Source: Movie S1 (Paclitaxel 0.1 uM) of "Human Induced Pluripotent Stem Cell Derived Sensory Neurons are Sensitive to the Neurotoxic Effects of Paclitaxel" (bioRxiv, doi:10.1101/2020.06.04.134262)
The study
The authors turn human induced pluripotent stem cells (line WTC11) into sensory neurons, mature them for about 35 days, expose them to chemotherapy drugs, mainly the microtubule stabiliser paclitaxel, and examine neurites, calcium responses and mitochondria.

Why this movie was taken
It is one of a set of three (vehicle, 0.1 µM and 1 µM paclitaxel) made to follow mitochondria along neurites. This one is the 0.1 µM condition; exposure was probably 72 h, as in the matching figure, but the movie caption does not say. Live neurons were stained with MitoTracker Green FM, which marks mitochondria regardless of membrane potential, and TMRM, whose signal depends on membrane potential. The single greyscale panel is probably MitoTracker Green, the dye used to follow movement; bright spots are mitochondria. Spinning disk confocal, 100X objective, 37°C, one image every 3 s for 6 min (120 frames). No scale bar or clock is shown.

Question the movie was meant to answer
Do mitochondria move along the neurites of neurons exposed to 0.1 µM paclitaxel, and if so how much and in which directions?

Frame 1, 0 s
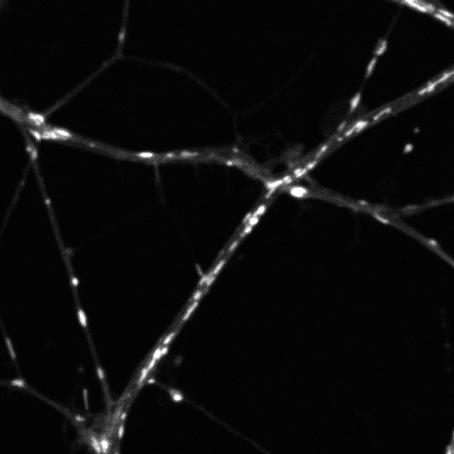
These human sensory neurons depend on long neurites in which mitochondria supply ATP and buffer calcium far from the cell body. In axons generally, microtubules run lengthwise with plus ends outward; kinesin-1, linked through Miro and TRAK adaptors, carries mitochondria outward, and dynein brings them back. Many axonal mitochondria stay parked at any moment while a minority travel in runs and pauses. Paclitaxel binds β-tubulin inside the microtubule and stabilises the polymer, which could disturb these tracks or the motors' use of them, so the movie asks whether transport persists at 0.1 µM.

At the start, the neurites form a connected network of thick tracts, probably bundles of several neurites, joined by thin branches, with no obvious fragmentation. Their mitochondria are mostly separate short rods and ovals aligned with the neurite axis. They crowd the diagonal tract, lie widely spaced in thin branches, and gather at several junctions, where they may be docked, paused or simply overlapping. The brightest rounded body, beside the central crossing, could be a swollen mitochondrion or a cluster.

If this is MitoTracker Green, it reports where mitochondria are, not how well polarised they are. One frame cannot separate moving from parked organelles, and without an identifiable cell body, outward and inward travel cannot be assigned.

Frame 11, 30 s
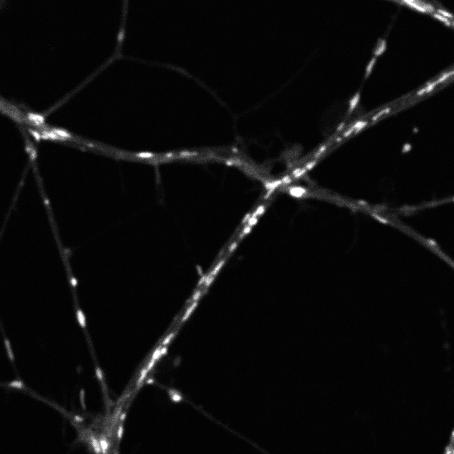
Nearly all the mitochondria stay parked over these 30 s. The rods in the diagonal tract, the widely spaced ones in thin branches and the junction groups keep their order and spacing, and the slight common shift is stage or sample drift rather than transport. In other axons, motor-driven mitochondria typically run at a few tenths of a micrometre per second or faster, so a sustained run should have carried one beyond its own length, and none clearly does so here. Short runs within the crowded tract could still be hidden.

The junction groups and the bright body at the crossing persist unchanged, so they are not brief overlaps of passing organelles. Their mitochondria are probably anchored, for instance by syntaphilin, or held in long pauses. Weakened motor engagement on paclitaxel-stabilised microtubules is another possibility, but neurons normally park many mitochondria too, so 30 s without the vehicle movie cannot implicate the drug.

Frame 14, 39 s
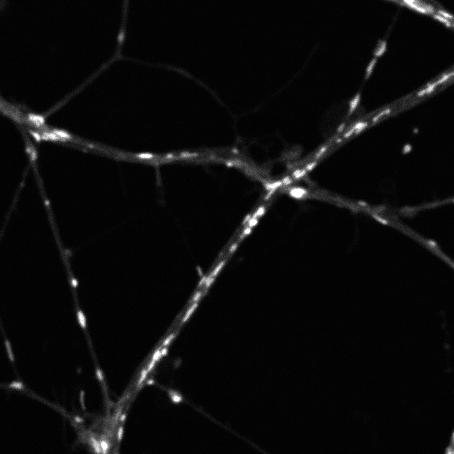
The mitochondria remain parked for another 9 s. In the diagonal tract, the row of rounded organelles below the crossing and the elongated ones further along keep their order and spacing through every frame. The widely spaced mitochondria in the thin branches also hold their places, apart from a tiny shift shared by the whole field, which is drift. The short rod angled off the side of the diagonal tract stays put too, so it is probably sitting in the base of a side branch rather than passing into it.

Because images come every 3 s, a steady run in a sparse branch should be easy to follow, and none appears. That strengthens the case for stable anchoring or long pauses there, but 9 s is brief compared with the pauses known in other axons. The neurites themselves stay continuous, so the stillness does not come with visible breakage. It still cannot distinguish normal docking from a paclitaxel effect.

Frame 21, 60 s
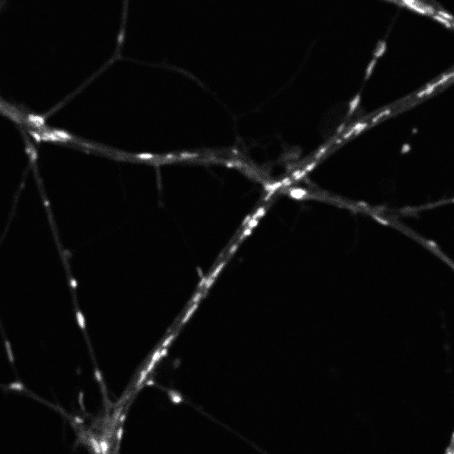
The mitochondria stay parked through a full minute, so any transport in these neurites is rare or too short-ranged to stand out. Along the diagonal tract, the rounded organelles below the crossing and the rods beyond them keep their order and gaps in every frame, and the rod at the side branch has neither entered the tract nor left it.

In the long thin branch at the left, the mitochondria shift slightly sideways together while the thick tracts hardly move. The flexible neurite is probably swaying and carrying its organelles with it; motor-driven travel would change their spacing along the branch. The small shifts are therefore not all whole-field drift.

One faint exception begins at the end. In the horizontal tract, just beyond the bright group at the left junction, a dim round body that had held still blurs into a short streak from about 57 s. It may be starting to move, or be two overlapping organelles coming apart. A small nub also rises on the arching neurite, the first sign of a new side process. Stable docking remains a simple explanation for the rest, but reduced motor engagement under paclitaxel would look the same without the vehicle movie.

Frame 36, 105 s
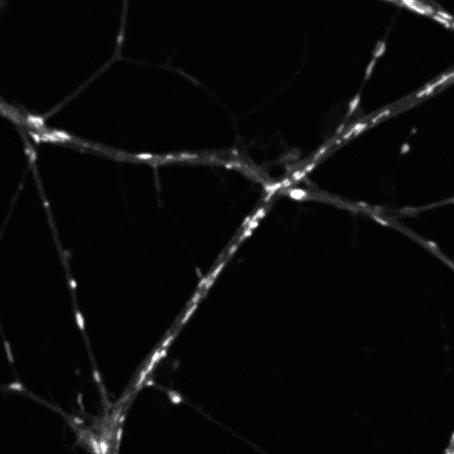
Most mitochondria stay parked, but at least one small organelle now moves back and forth. In the horizontal tract beyond the left junction, the dim body resolves into two. One slides toward the junction by about two of its own widths, reaching its furthest point near 78 s, and comes part of the way back; the other shifts the opposite way. By 105 s they lie side by side with a clear gap. Their combined signal roughly matches the original spot, so they may be two overlapping organelles separating or one dividing. This is short-range shuttling, not a sustained run.

The diagonal tract, the rod at the side branch and the spaced mitochondria of the thin branches keep their order.

On the arching neurite, the nub grows into an upright twig by about 80 s and leans over by 105 s, while its neighbouring process takes on a stronger bend. Steady growth from a nub fits a filopodium, probably built by actin assembly, better than a process drifting into focus. The dim elongated stretch next to it becomes more distinct and has slid along the arch, away from the twig. It could be a weakly labelled mitochondrion or a local thickening of the neurite.

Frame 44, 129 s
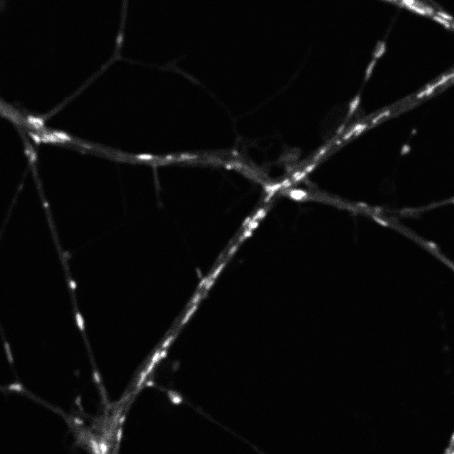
The dim pair in the horizontal tract closes up again while the bright mitochondria remain parked past two minutes. The two bodies draw together and by about 126 s are nearly one spot, so this organelle traffic reverses direction and gains no net distance. At the crossing, the bright body, the row along the diagonal tract and the beads of the branch joining it from above hold their order and spacing, and the spaced organelles in the left branch shift only slightly together.

A mitochondrion can also change shape without travelling. The slender rod lying free of the tracts beside the lower junction has shortened to about two-thirds of its starting length and become thicker, which fits contraction or coiling, though a tilt out of the focal plane is possible.

In the arching neurite, the side twig persists but leans further over on a widening base, and the neighbouring process kinks briefly and then smooths. A twig that lasts and swings fits a flexible, probably actin-based filopodium better than a passing focus change. The dim stretch beside it stays where it is.

This motility suggests the neurites are alive, so general cell death is an unlikely reason for the stillness; a drug effect remains untested.

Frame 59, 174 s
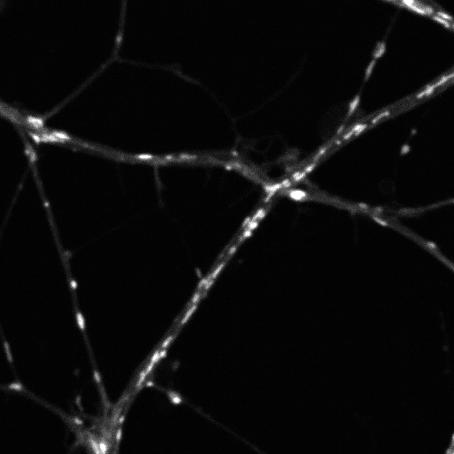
The bright mitochondria stay parked for another 45 s, now almost three minutes, while the dim pair in the horizontal tract merges and parts again. The two bodies coincide in one spot from about 135 to 150 s, then one moves away from the junction by about its own width or a little more and lingers there. Repeated meeting and parting looks more like two small organelles shuttling past each other than a single division, although brief fusion cannot be excluded. The paired organelles below the crossing, the rods further down the diagonal tract, the rod at the side branch and the spaced mitochondria in the left branch keep their gaps.

The twig on the arching neurite swings down until it lies along the shaft and is lost as a separate process by about 150 s, leaving a rounded nub at 174 s. A life of about a minute and a half fits a filopodium, probably one that folded and was absorbed. The short branch hanging from the horizontal tract develops a small bulge on its side from about 150 s.

Actin-based remodelling therefore probably continues while long-range microtubule transport is undetected. That contrast is compatible with impaired transport under paclitaxel, but equally with ordinary long-term docking.

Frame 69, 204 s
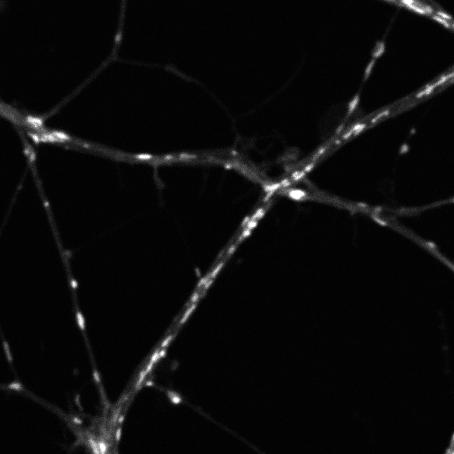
The dim pair in the horizontal tract comes together for a second time, so the faint spot beside the left junction becomes compact and bright again by about 195 s. The organelle that had moved away from the junction returns to its partner. Movement there is real but confined to a stretch a few organelle widths long, and it reverses. Everything brighter remains parked: the paired organelles below the crossing, the rods along the diagonal tract and the rod at the side branch keep their gaps, as do the spaced mitochondria in the left branch.

Fine processes keep adjusting. The nub left by the folded twig smooths into the arch, and the thickened stretch of the arch slides back toward it. That return fits a deformable swelling or a change in the neurite's bend better than cargo carried away by a motor. The short branch hanging from the horizontal tract turns its existing bulge into a clearer kink by about 195 s, and this persists. Local membrane and actin activity or slackening of the branch could cause it, but no mitochondrion enters. The cause of the general stillness remains unresolved.

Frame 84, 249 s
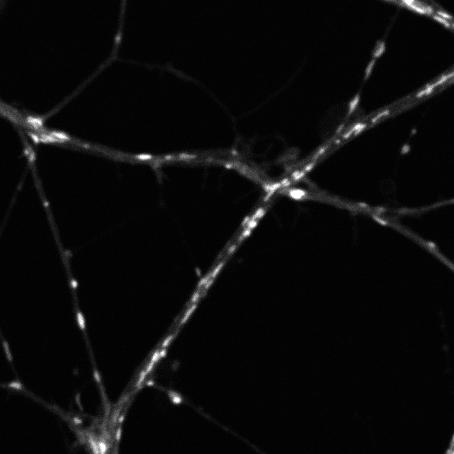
The mitochondria stay parked for another 45 s, so more than four minutes have passed without a sustained run in either direction. At the crossing, the bright body, the row climbing the upper diagonal tract and the beads of the joining branch keep their order and gaps. The reunited pair beside the left junction now holds still as one spot, so its shuttling comes in episodes separated by pauses. The isolated pair on a barely visible process at the right shifts slightly, with little change in spacing, which fits a swaying neurite better than motor-driven travel.

Fine processes continue to change. The short branch hanging from the horizontal tract loses its kink and runs straighter from a broader base, so that bulge was temporary, probably local membrane and actin activity or a change in tension. Hair-like processes and loops around the crossing become somewhat clearer, perhaps filopodia moving or coming into focus. None carries a visible mitochondrion, so this surface activity does not depend on organelle delivery over this time. Docking and drug-impaired transport remain indistinguishable.

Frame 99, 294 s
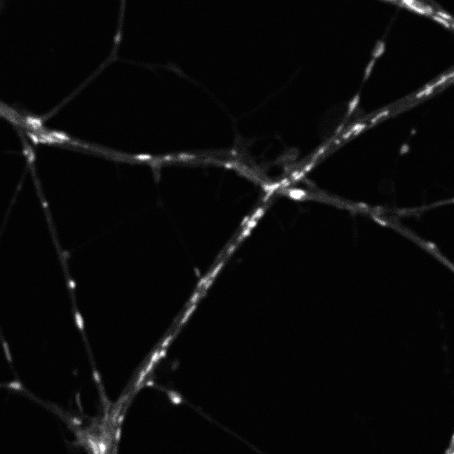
A small organelle makes the most directed movement so far, though a short one. Beside the left junction, the dim spot parts again just after 282 s, and one member slides toward the junction, covering about two of its own widths by 294 s. The other stays close to the starting point. Motor-driven transport is therefore probably not abolished in this tract, even if it is brief. With no cell body in view, neither direction can be called outward or inward. The bright mitochondria along the diagonal tract, at the crossing and in the joining branch keep their order and gaps.

The thin neurites also move. The spaced mitochondria of the left branch shift sideways together with their separations kept, while the thick tracts hold still. The short branch hanging from the horizontal tract is better described as the root of a very faint Y-shaped bridge, with one arm reaching the left branch and the other the rod beside the diagonal tract. The bridge's junction shifts the same way as the left branch, so they may be linked under tension, although both could simply be swaying in the medium.

The hanging branch loses the small fork at its lower end and tapers into the thread. No mitochondrion enters the bridge, and whether paclitaxel contributes to the general stillness remains open.

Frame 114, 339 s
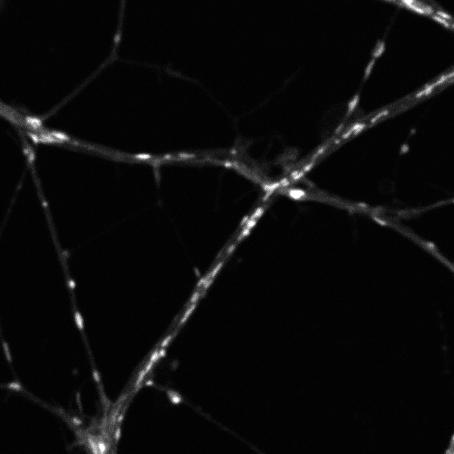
The bright mitochondria remain parked for another 45 s, while the dim pair beside the left junction stays apart. The member that ran toward the junction stops at about 300 s and creeps back slightly; its partner moves the other way until about 320 s and then wavers. In the diagonal tract, the paired organelles below the crossing, the rods beyond them and the rod at the side-process base keep their order and gaps, as do the spaced mitochondria in the left branch. Immobility is therefore the common state here, with only confined shuttling among the dimmest organelles. In rat sensory axons, too, otherwise static mitochondria can wobble by a few micrometres [PMC9025594].

The slender free rod beside the lower junction, shortened earlier, is close to its original length again, though dimmer, so its shape change was reversible or a tilt that has been undone.

Fine processes still adjust. The dim thickening on the arching neurite flattens into a longer stretch as the arch changes its bend, and a short spike now hangs from the arch's lower side. The root of the Y-shaped bridge becomes slimmer, while its thread persists without receiving an organelle. Only comparison with vehicle could attribute the lack of sustained transport to paclitaxel.

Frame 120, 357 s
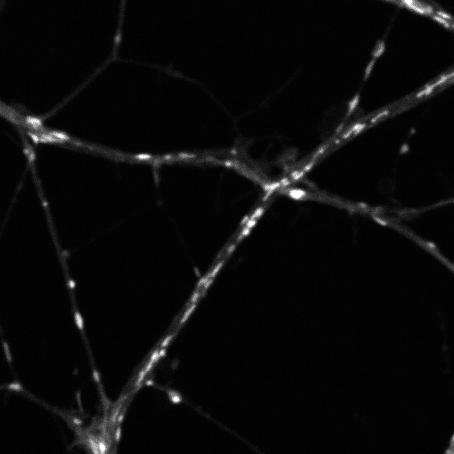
The bright mitochondria stay parked to the end of the recording, so this field shows no sustained run in either direction over about six minutes. Those in the diagonal tract, at the crossing and in the joining branch keep their order and gaps, as do the isolated pair on the faint process to the right and the spaced organelles of the left branch. The dim pair beside the left junction remains separated and jitters by less than a few organelle widths, so what movement exists here stays local.

The finest structures change little in these last seconds. Where the faint side neurite meets the right-hand tract, its base keeps a loose, web-like form, and a faint strand just above it alters its angle, possibly from small membrane and actin rearrangements or a slight focus change. The hair-like loops above the crossing persist, and no mitochondrion enters either site.

The frames show immobility of most organelles, not its cause. Anchoring, long pauses and paclitaxel-impaired motor transport all remain possible, and the matched vehicle and 1 µM movies are needed to separate a drug effect from this culture's baseline.

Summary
Sensory neurites depend on mitochondria for local ATP and calcium buffering. In axons generally, kinesin-1 carries them outward along microtubules and dynein carries them back, while anchors hold many in place. In this field, the bright mitochondria in the diagonal tract, at the crossing and in the sparse branches kept their order and spacing from 0 to 357 s. Most small displacements were shared across the field (drift) or among neighbours on swaying thin neurites. The exception was a dim pair in the horizontal tract beyond the left junction: one spot parted into two at about 60 s, closed by about 130 s, parted again at about 155 s, closed by about 195 s and parted a third time after 282 s.

The finest processes also changed. A twig rose on the arching neurite from about 55 s, leaned by 105 s and had folded onto the shaft by about 150 s. The branch hanging from the horizontal tract bulged from about 150 s, kinked by about 195 s and had straightened with a broad base by 249 s, which slimmed by 339 s. These changes probably reflect membrane, actin and tension changes in living neurites, though focus may contribute. The network showed no obvious fragmentation.

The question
The movie answers this partly. I saw no sustained mitochondrial run in either direction. In the left branch, gaps between neighbours changed by about 1% or less over the recording. Movement was limited to the dim pair, which shuttled both ways over about two to three of its own widths; its fastest run, toward the left junction, took about 18 s. With no identifiable cell body, outward and inward cannot be assigned. Other short shuttles within crowded bundles, dim organelles and out-of-focus movement could be missed.

The companion movies do not support blaming paclitaxel. In the vehicle field the bright mitochondria also kept their places, with only faint, ambiguous oblique streaks in one neurite, and along the three paths I examined in the 1 µM field they were immobile. Published rodent sensory-neuron work reports that paclitaxel alone lowers mitochondrial mobility [PMC10251481], but one field per condition here cannot test that. Immobility could mean anchoring, long pauses or impaired transport.

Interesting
1. Two dim organelles meet and part repeatedly while everything brighter stays still. They could be small mitochondria shuttling on separate tracks in the bundle, or one organelle that divides and fuses. I am confident of the movement, less so of its mechanism. Test: photoactivate one member with a matrix-targeted protein and see whether signal is shared.

2. Many vehicle mitochondria blink, and the paclitaxel ones do not. About 29 of 69 bright spots in the vehicle field changed by more than 40% within 9 s, against none of 77 here and none of 63 at 1 µM. Similar fluctuations are known for TMRM in cultured neurons [PMC3587568], so the vehicle panel may show TMRM or suffer more light stress; its overall signal also falls faster. A drug effect is only one possibility. Test: record both dyes in all conditions at equal exposure.

3. Fine processes remodel beside immobile mitochondria. Actin-driven activity may persist while microtubule transport is low. I am confident of the contrast, less so of actin. Test: image an actin reporter with MitoTracker, add latrunculin, and compare with vehicle.

4. Stationary mitochondria can change shape. The free rod beside the lower junction shortened by about a third by 129 s and had recovered its length by about 320–340 s; the rod at the side-process base drew in its outer tip within the first 40 s and dimmed by about 105 s. Contraction, coiling, tilt or focus could explain both, with bleaching adding to the dimming. My confidence that this is biological is moderate for the first and low for the second. Test: fast z-stacks with a matrix-targeted fluorescent protein and a membrane marker.

